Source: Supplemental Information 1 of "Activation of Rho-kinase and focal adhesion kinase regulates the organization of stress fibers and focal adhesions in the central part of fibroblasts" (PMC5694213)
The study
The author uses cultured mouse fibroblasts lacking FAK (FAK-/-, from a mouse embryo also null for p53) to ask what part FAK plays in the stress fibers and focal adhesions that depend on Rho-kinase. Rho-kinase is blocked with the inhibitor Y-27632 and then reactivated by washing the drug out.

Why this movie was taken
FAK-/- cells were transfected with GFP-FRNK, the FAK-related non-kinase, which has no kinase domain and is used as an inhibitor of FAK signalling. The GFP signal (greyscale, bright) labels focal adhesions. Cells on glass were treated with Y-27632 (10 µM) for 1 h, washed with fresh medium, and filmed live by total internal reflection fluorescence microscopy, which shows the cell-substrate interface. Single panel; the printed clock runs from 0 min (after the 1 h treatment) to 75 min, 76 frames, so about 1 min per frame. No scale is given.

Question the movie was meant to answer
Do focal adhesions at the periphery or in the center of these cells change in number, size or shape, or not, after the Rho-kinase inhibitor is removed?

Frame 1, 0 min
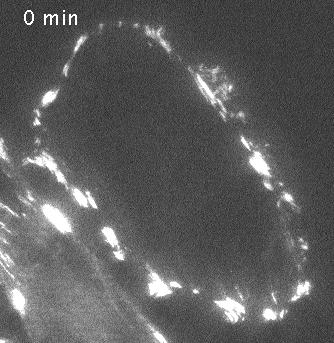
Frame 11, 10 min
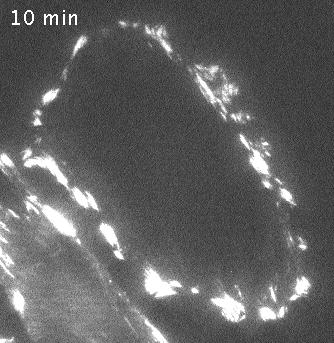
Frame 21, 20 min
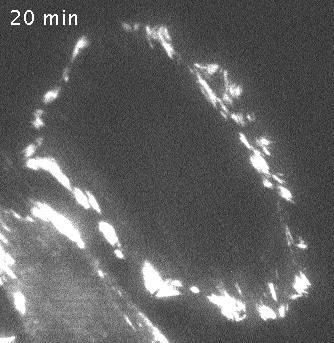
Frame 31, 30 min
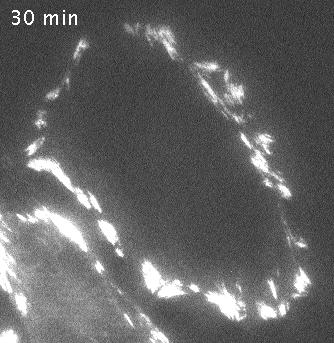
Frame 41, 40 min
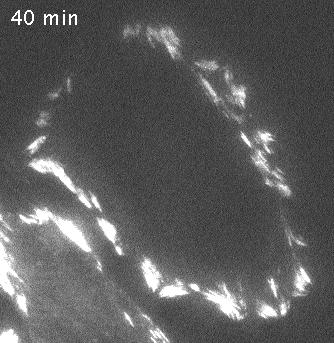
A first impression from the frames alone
The main cell's center lacks plaques and also almost all diffuse GFP-FRNK signal, while the neighbor's interior glows. Seen: the main cell's interior stays about as dark as the glass outside it for 75 min, although its rim plaques are saturated. The neighbor has similarly saturated plaques over a clearly brighter diffuse interior. Established: TIRF reports only protein close to the glass, and FAK-null fibroblasts have been described with focal adhesions concentrated at the periphery. Inference: the main cell may carry little unbound FRNK, or its ventral membrane may arch out of the evanescent field between rim anchors. If it arches, the bare center reflects lack of close contact and may predate the drug, so it need not mean a failed response to Rho-kinase recovery. If FRNK dose differs, the two cells also form an accidental dose comparison.

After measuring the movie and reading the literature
One cell's center was probably dark before drug
Of two neighbouring cells with similarly bright adhesion spots at their edges, one shows only about a tenth of the other's faint interior glow, and a still picture in the paper that I match to the same pair shows the same difference, probably from before the drug; why that center is dark was not tested.

What could not be tested comes first: no epifluorescence, membrane marker or dated pre-drug frame exists, so the cause of the dark center is open. The one spatial test available partly went against my preferred reading.

In fibroblasts lacking FAK, GFP-FRNK marks adhesion plaques. The first reader noted that the main cell's center lacks plaques and diffuse signal while the neighbor glows. This is real, in 1 of 2 cells over 76 frames. The main interior lies 5.5-7.3 grey levels above glass and the neighbor's 60-62, a ratio near one tenth. Part of the main cell's excess is halo, but about 5 levels remain after modelling it. Stable spots are absent there, although injected spots of 8 levels were recovered 45 times in 50. Rim plaques clip to a similar extent in both cells (0.06-0.32 against 0.15-0.25), which hides their true ratio.

The main cell may hold little unbound FRNK, or its base may arch away from the glass. Beside plaques the membrane should be close, so a low dose predicts little diffuse signal there and an arch predicts strips that fade inward. Both occur. In 5 of 9 measurable sectors the inside differs from the outside by under 4 levels, but in 4 it exceeds it by 6-18, and along the lower right and bottom this fades inward. My first, right-side measurement had missed this. Even the strongest strip is below the neighbor's 45-50 levels, and a faint mound sits mid-cell. A GFP-actin FAK-/- cell shows a readable center, but that is one cell. I put a low free pool at about 45% and arching at about 35%; they may combine.

On timing, Fig. 2A appears to show this same pair. At the printed scales, without rotation, the neighbor's edge falls within 1.5 um of its place in frame 1, against over 50 um for mirrored fits; hand-traced outline overlap alone was not decisive. The main cell is already dark and the neighbor glows; a third cell there is not dark by eye. The figure precedes any mention of drug, so it is probably pre-drug, which is an inference.

The paper reports peripheral plaques, slight central expression and no central change, and left FRNK in FAK-/- cells out of its counts. It does not discuss the diffuse difference. No other movie carries FRNK, so repetition is untestable. A plaque-poor center in FAK-null cells is known. What remains is a caution about one cell: its center was probably bare beforehand, so its lack of change says little alone about Rho-kinase recovery.

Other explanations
(a) Ventral membrane arched out of the evanescent field, about 35% as main cause. For: rim-only adhesions; inner strips of signal in 4 of 9 sectors that fall off toward the center. Against: in 5 of 9 sectors no such strip; even the strongest strip (+18) is well below the neighbor's 45-50; a mound in mid-cell; a GFP-actin FAK-/- cell (n=1) has a readable center. Directional scattering from the bright bottom plaques could also make the strips. Low dose and arching may act together.
(b) Uneven illumination or display scaling, about 8%. Against: the contrast changes across a narrow gap between cells, main-cell plaques beside the neighbor are as clipped as those at the bottom, and it recurs in the differently framed Fig. 2A. For: the top and right rim is less clipped than the rest (0.06-0.15 vs 0.28-0.32).
(c) Neighbor glow is halo from its own plaques, about 5%. The glass-fitted model over-predicts the neighbor by 22-24 levels, so it cannot rule this out; the step at its edge argues against.
(d) Drug effect or failed response to Rho-kinase recovery, about 7%. Against: present at frame 1 and in Fig. 2A; frame 1 alone follows 1 h of drug, so this rests on the inferred time of Fig. 2A.

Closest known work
Nearest: PMC5694213 (source, opened): same plaque-poor center and peripheral adhesions in GFP-FRNK FAK-/- cells; no discussion of diffuse signal or dose.
PMC10082854 (passages opened): GFP-FRNK in Fak-KO MEFs localizes to adhesions, persistent and with more static edges than FAK-GFP; the passages read contain no TIRF comparison of diffuse signal.
PMC7017285 (passages opened): review restating few central, large peripheral adhesions in FAK-/- cells and no change with GFP-FRNK.
PMC7815909 (abstract only): roughly 100 nm TIRF depth, background.
Left as new: only the measured tenfold difference in diffuse signal between two cells and the Fig. 2A match.

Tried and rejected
Withdrawn: my earlier statement that residual glow is weakest near the rim throughout. It came from the right side only; the sector test shows extra inner signal in 4 of 9 sectors. Rejected: 'as dark as glass' taken literally. Not used: interior-neighbor fluctuation correlation (r=0.83), which shares glass subtraction, illumination and focus. Outline overlap alone did not establish identity with Fig. 2A. Neighbor spot counts (22-39) were rejected because the threshold came from quieter glass. A plaque-intensity dose ratio was not attempted because of clipping.

